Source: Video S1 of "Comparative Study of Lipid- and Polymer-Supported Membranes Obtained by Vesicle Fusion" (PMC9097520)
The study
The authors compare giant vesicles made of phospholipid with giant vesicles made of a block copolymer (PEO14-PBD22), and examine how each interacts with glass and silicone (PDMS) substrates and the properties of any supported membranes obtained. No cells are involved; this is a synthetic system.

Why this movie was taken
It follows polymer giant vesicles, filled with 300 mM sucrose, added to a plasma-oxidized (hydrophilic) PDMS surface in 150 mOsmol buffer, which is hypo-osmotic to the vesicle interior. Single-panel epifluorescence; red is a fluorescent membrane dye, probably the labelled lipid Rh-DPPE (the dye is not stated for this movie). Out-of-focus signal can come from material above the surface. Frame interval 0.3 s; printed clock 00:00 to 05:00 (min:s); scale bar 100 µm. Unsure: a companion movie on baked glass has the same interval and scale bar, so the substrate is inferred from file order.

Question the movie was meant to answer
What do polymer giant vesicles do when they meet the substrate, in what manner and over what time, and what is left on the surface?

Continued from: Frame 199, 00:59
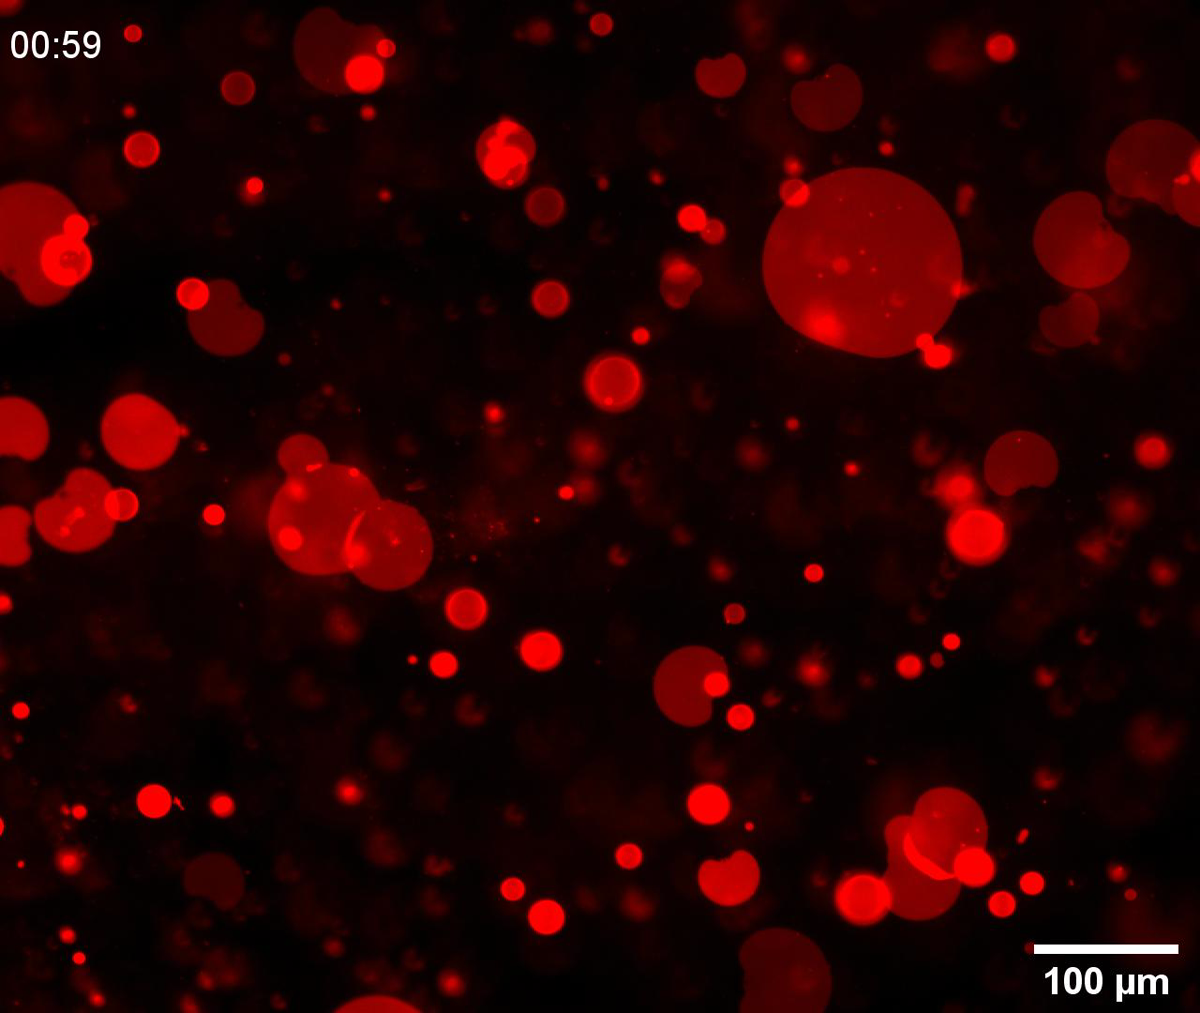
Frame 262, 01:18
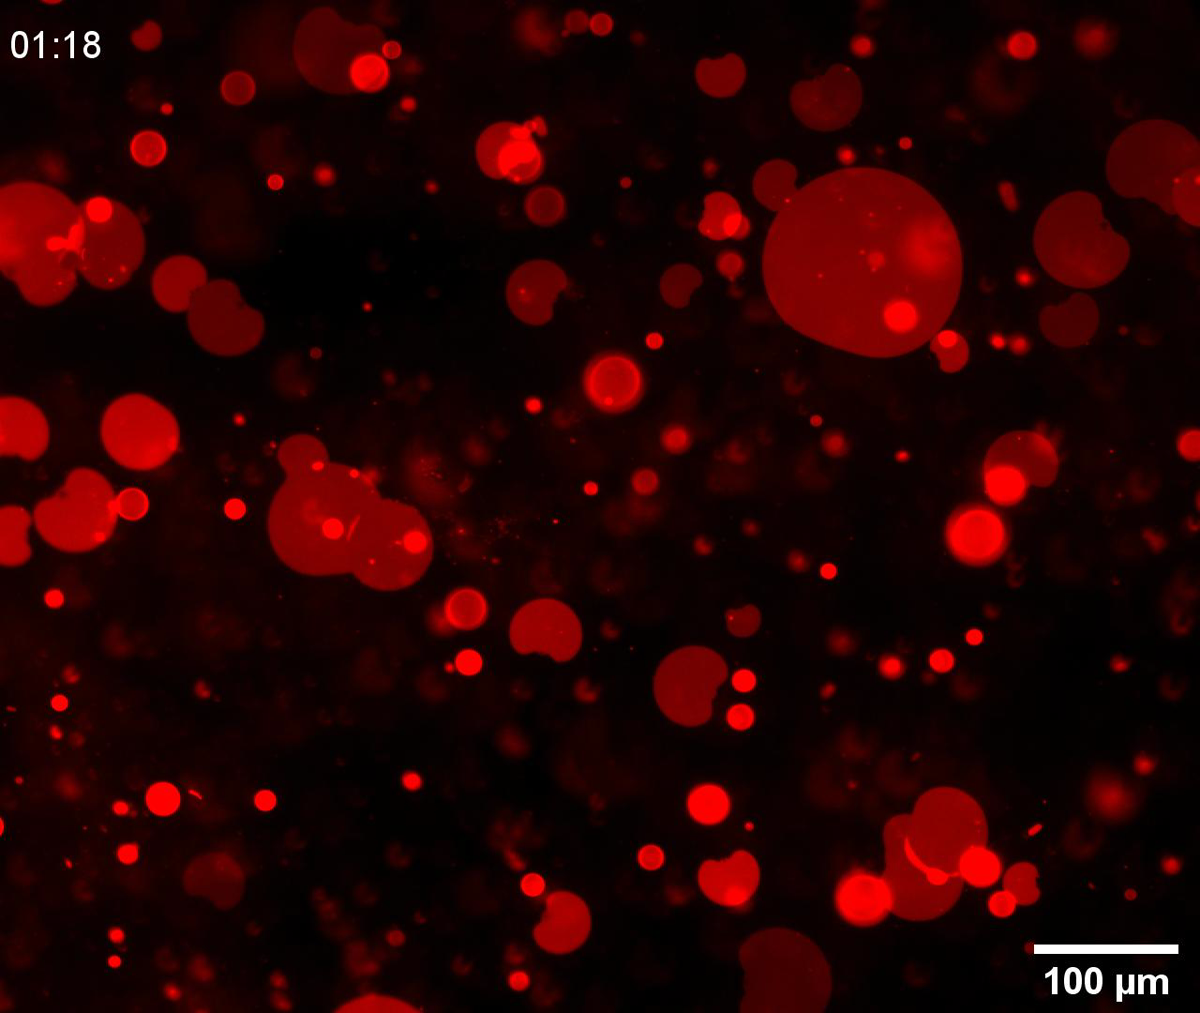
The polymer vesicles keep failing one by one at about the same rate, with at least ten new sheets in 19 seconds. One near mid-field opens by 01:02 from about 29 to 50 µm wide, another by 01:06 from about 26 to 43 µm; both leave notches, again fitting off-centre pores. Vesicles beside existing sheets, including two at the large sheet's edge and one next to a notched patch at left, spread onto neighbouring bare PDMS. By 01:18 the vesicle on the upper-left sheet also extends membrane beyond its margin. Deposited membrane therefore probably limits further spreading, favouring one layer over stacks.

The junction crescents now reorganize. The one on the round sheet shortens to a thin streak. The lower-right one thins along most of its length while its lower end swells into a rounded bulge, with a fine thread to the bright vesicle beside it. Excess membrane there seems to be gathering toward one point, as expected if it minimizes exposed edge or line tension, without lying down flat. Whether the two sheets have also joined is not shown, because nothing reports dye exchange.

The rimmed vesicle near mid-field, captured at about 00:07, remains intact after about 71 s.

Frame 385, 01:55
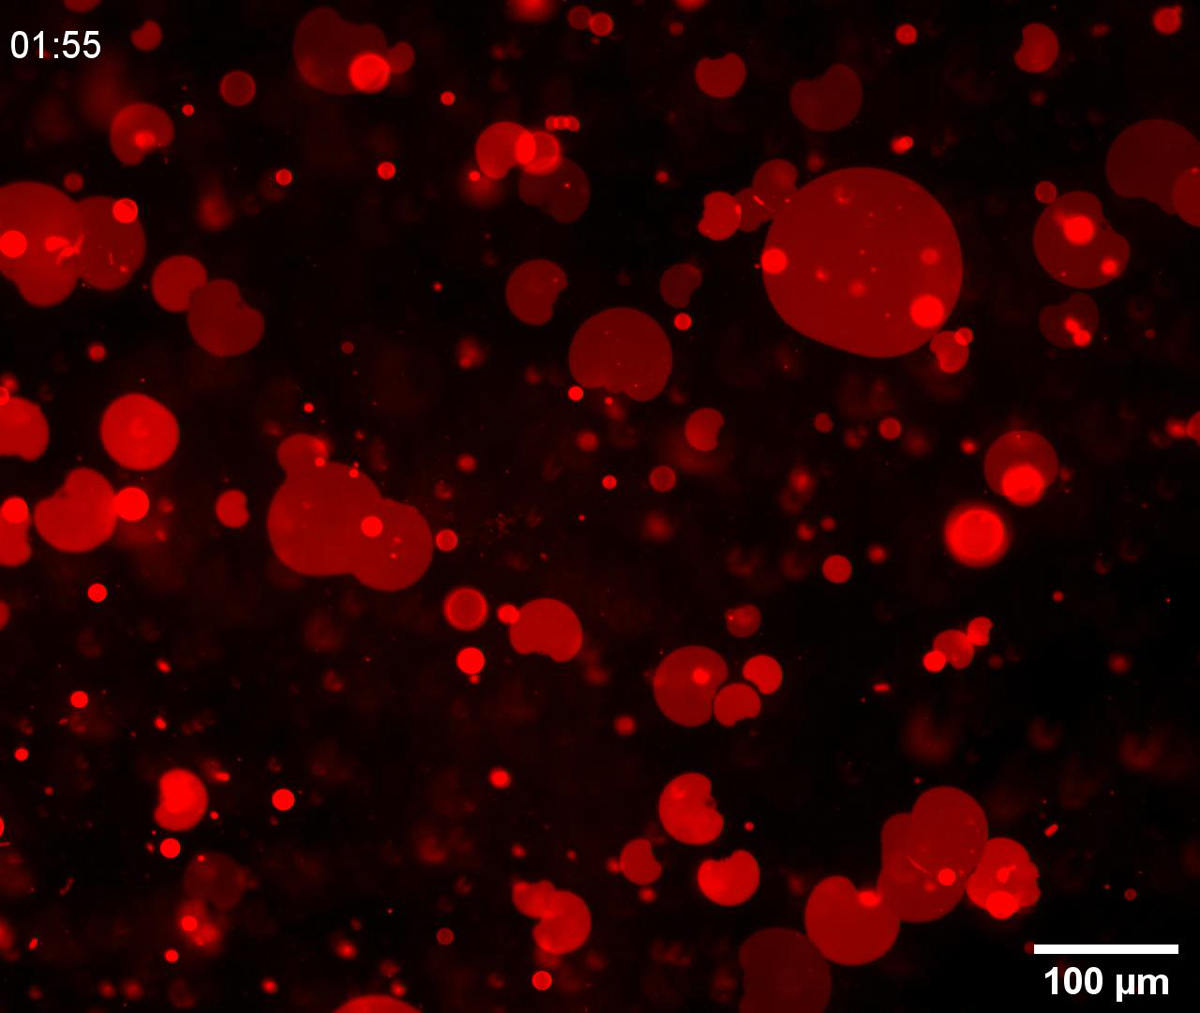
Conversion continues at an undiminished rate, with about twenty new sheets in 37 seconds, and more of the long-held vesicles give way. The larger mid-field vesicle, which crept until about 00:17, fails just after 01:18, about a minute after stopping, and spreads from about 42 to 72 µm wide. At lower centre a bright 30 µm vesicle that has sat still since about 00:25 holds for some 90 s before bursting near 01:55. Both leave notches on the old footprint, again suggesting off-centre pores. The rimmed vesicle captured at about 00:07 is still whole, so long adhesion delays rupture by amounts that differ from vesicle to vesicle.

Two adjacent small vesicles, unchanged since 01:18, burst about five seconds apart, near 01:43 and 01:49. Membrane contact or local flow might have linked them, but chance is possible. Their sheets lie closely beside the older patch, with dark gaps still visible, so neighbouring patches do not readily seal.

The lower-right crescent dwindles to a faint streak while the bulge at its end rounds into a compact body about 12 µm wide. Much of the excess membrane has probably drained into this body, which looks like a new vesicle sitting on the sheets.

Near-surface flow has slowed: some small vesicles drift only 12–30 µm. Several vesicles over sheets stay intact, perhaps because polymer-covered PDMS no longer offers strong adhesion.

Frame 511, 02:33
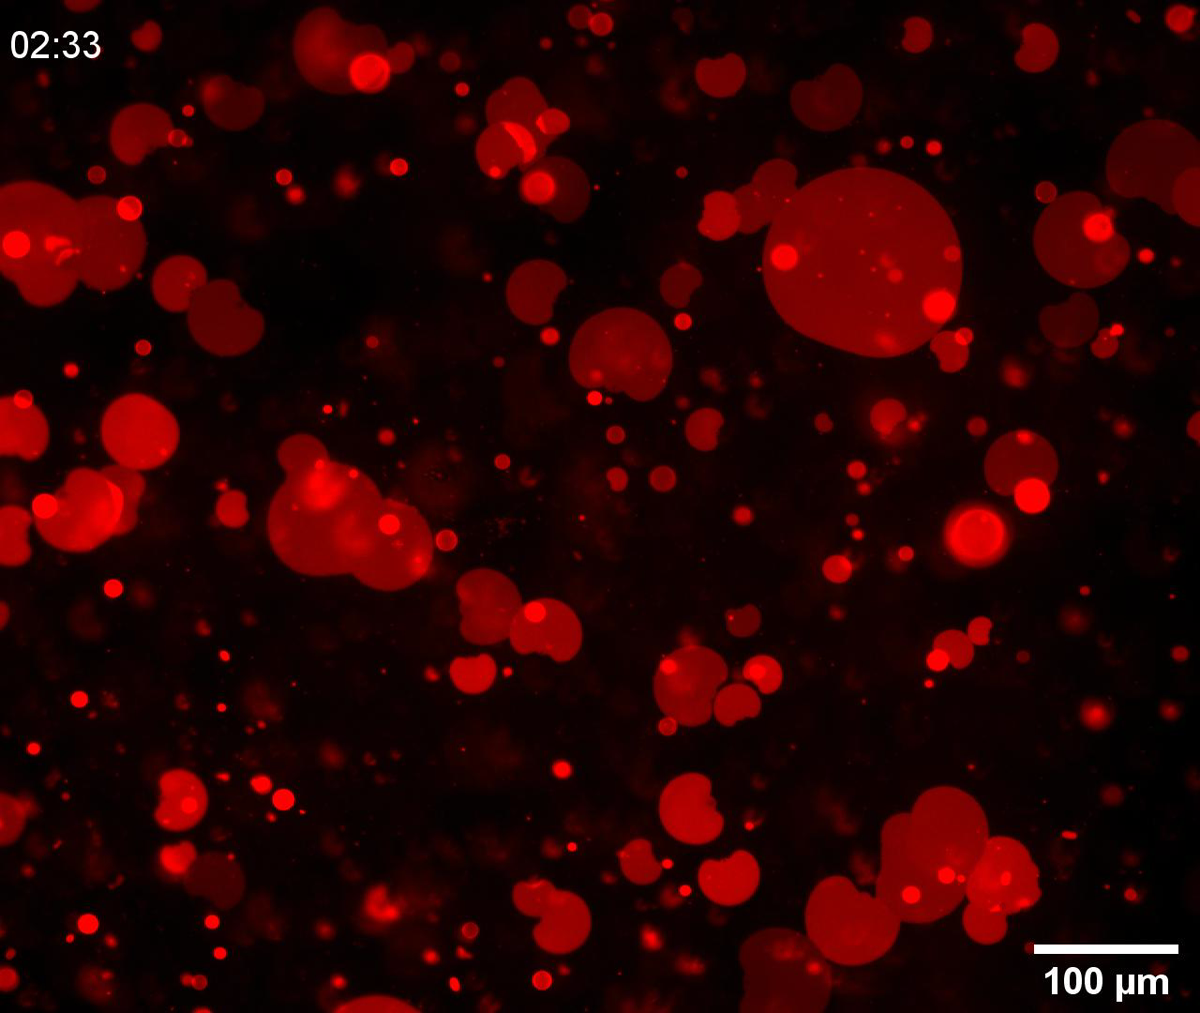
Conversion slows but continues, with about a dozen more vesicles becoming sheets in 38 seconds, and bare PDMS still drives it. The rimmed vesicle near mid-field, captured at about 00:07, at last opens near 02:10 after about two minutes in one place. Its width barely rose in all that time, from about 28 to 31 µm, so it waited as a nearly unchanged sphere; the notched sheet it leaves is about 52 µm long. The small vesicle just below it follows by 02:20, spreading from about 19 to 32 µm.

The vesicle beside the left patch is the round body that slid off that patch after the rupture at 00:39. It has stayed at the margin with a sharp rim since about 01:05 and spreads near 02:22, so a probably nested vesicle can rupture in its own turn. One in the upper cluster opens near 02:30. Both leave bright crescents against the older sheets. The upper crescent is about as bright as the two adjoining sheets added together, good evidence that one layer lies on top of the other.

Two vesicles on the large sheet instead creep about 7–10 µm and stay whole, while several small ones on bare PDMS hold position without bursting. This supports weak adhesion on polymer-covered surface, probably through PEO repulsion, and shows that capture on PDMS need not bring prompt rupture.

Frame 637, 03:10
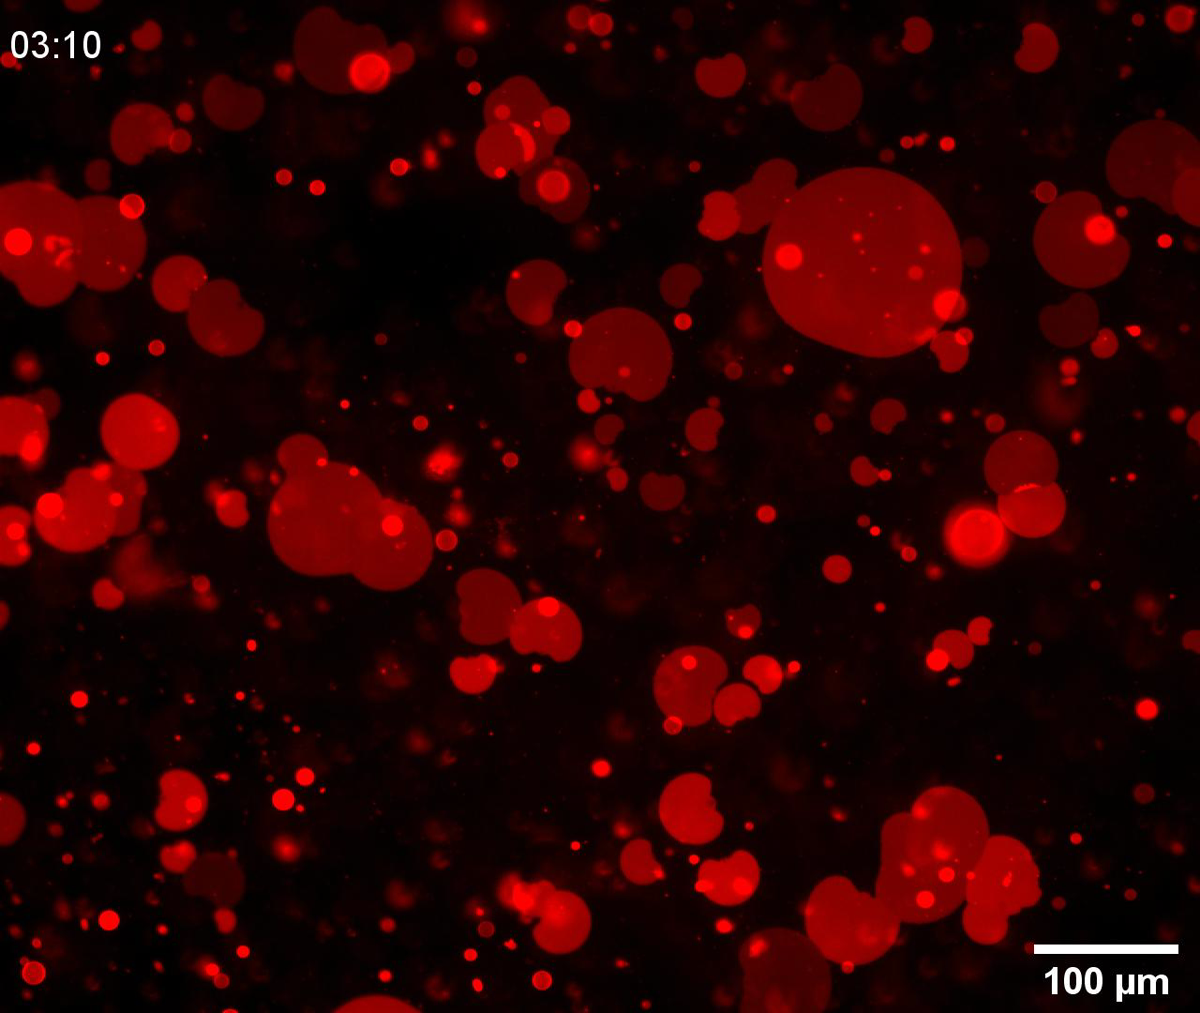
The polymer vesicles are still becoming supported sheets, with about a dozen new ones in 37 seconds, most from small vesicles. The bright vesicle beside the right-hand sheet, about 26 µm wide, waits until 02:56, then forms a sheet about 45 µm wide, extending over neighbouring PDMS. A thin bright line at the junction suggests overlapped membrane, while the larger bright vesicle next to it stays intact. The small rimmed vesicle near mid-field also opens, from about 19 to 30 µm.

The older crescents take different courses. The left one pulls together within about 12 seconds and then rounds into a single bright body that remains on the seam. Like the earlier lower-right junction, it suggests that excess membrane can close into a small vesicle-like body. The upper-cluster crescent instead slowly narrows while staying about as bright as both sheets combined, as expected if a two-layer overlap is sliding back.

At lower left, a small vesicle creeps about 30 µm, brushing past an anchored one; both stay separate, as expected if PEO brushes resist fusion. Several vesicles over sheets also remain whole, moving only a few micrometres.

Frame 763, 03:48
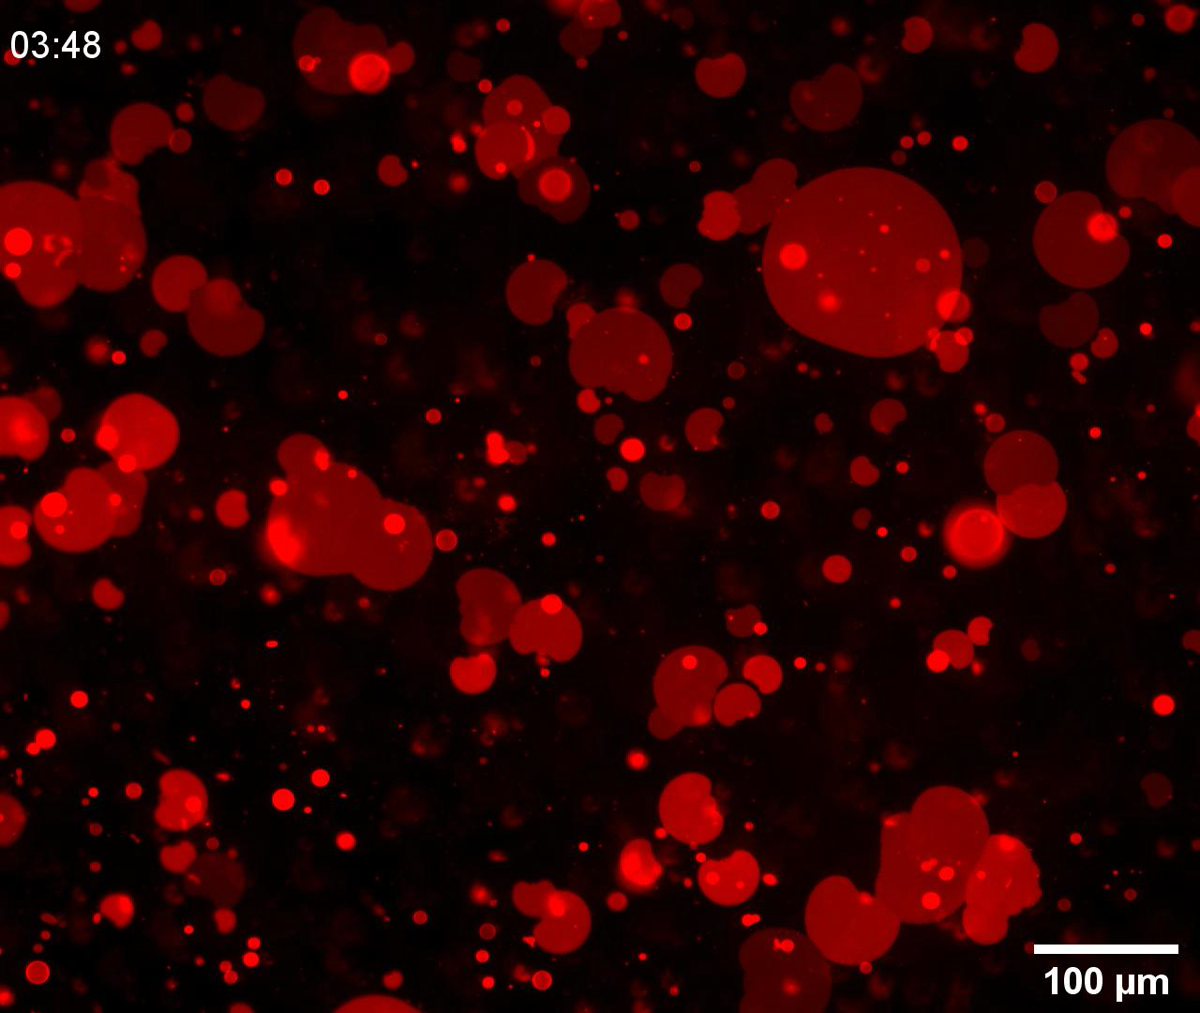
The remaining conversion is now mostly small vesicles, with about ten new sheets in 38 seconds, so bare PDMS can still rupture vesicles this late. The rimmed vesicle at the margin of the upper-left sheet, about 17 µm wide, spreads near 03:26 beyond that sheet's edge. One below the central group, about 13 µm wide, bursts at almost the same moment and becomes a lobe about 23 µm across over neighbouring PDMS; they lie hundreds of micrometres apart, so this is probably chance. Two small vesicles away from older sheets leave notched patches.

The bright line in the right-hand pair shortens and disappears without leaving a round body. There the overlap has probably slid flat or detached. The upper-cluster crescent keeps narrowing. The large vesicle beside the right-hand pair stays whole.

A blurred vesicle drifts about 100 µm onto the mid-left sheet, becoming brighter and more compact. At 2–3 µm/s, it shows how far the early flow has died down. Several rounded vesicles over sheets move only a few micrometres and persist, again suggesting that polymer-covered surface, probably through its PEO brush, does not promote rupture.

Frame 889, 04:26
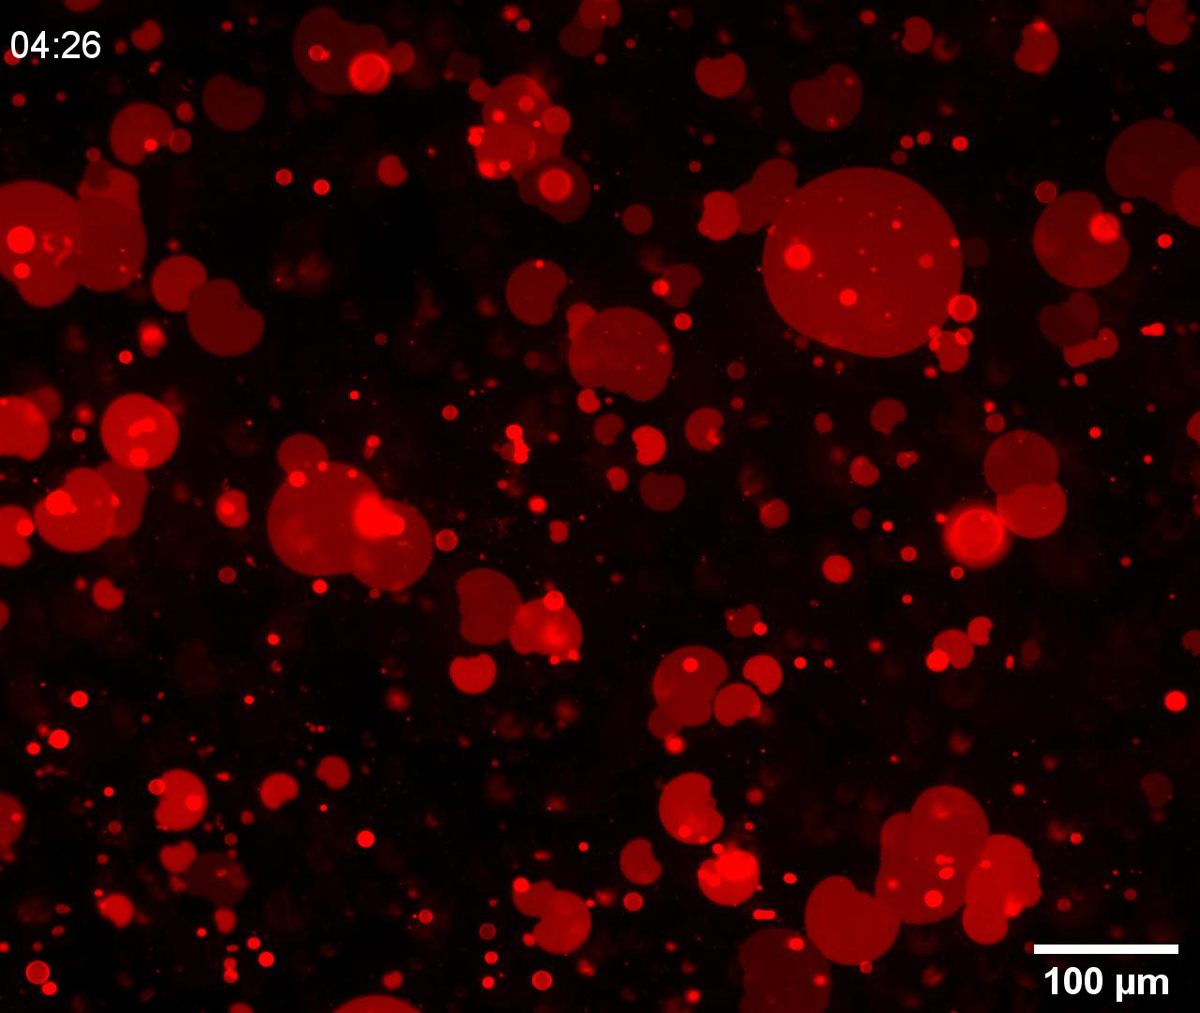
Small polymer vesicles that waited on bare PDMS are still rupturing, so the slow tail of conversion continues, with about nine new patches in 38 seconds. Of two neighbours at lower left, still rounded at 04:13, one opens by 04:20 and the other by 04:26, each going from about 12–16 µm to 22–26 µm wide. A similar vesicle near mid-field leaves a notched patch by 04:20. At equal pressure difference a smaller vesicle carries less membrane tension, which may help explain why these fail late, though slower settling could contribute.

The blurred vesicle on the mid-left sheet does not settle. It glides another 60 µm or so across the polymer-covered surface, reaching a small vesicle there without arresting or rupturing. At lower centre, bright out-of-focus membrane slides off one notched patch toward the next, leaving the first intact. Supported sheets therefore capture passing membrane poorly, consistent with PEO repulsion. The large bright vesicle beside the right-hand pair still survives.

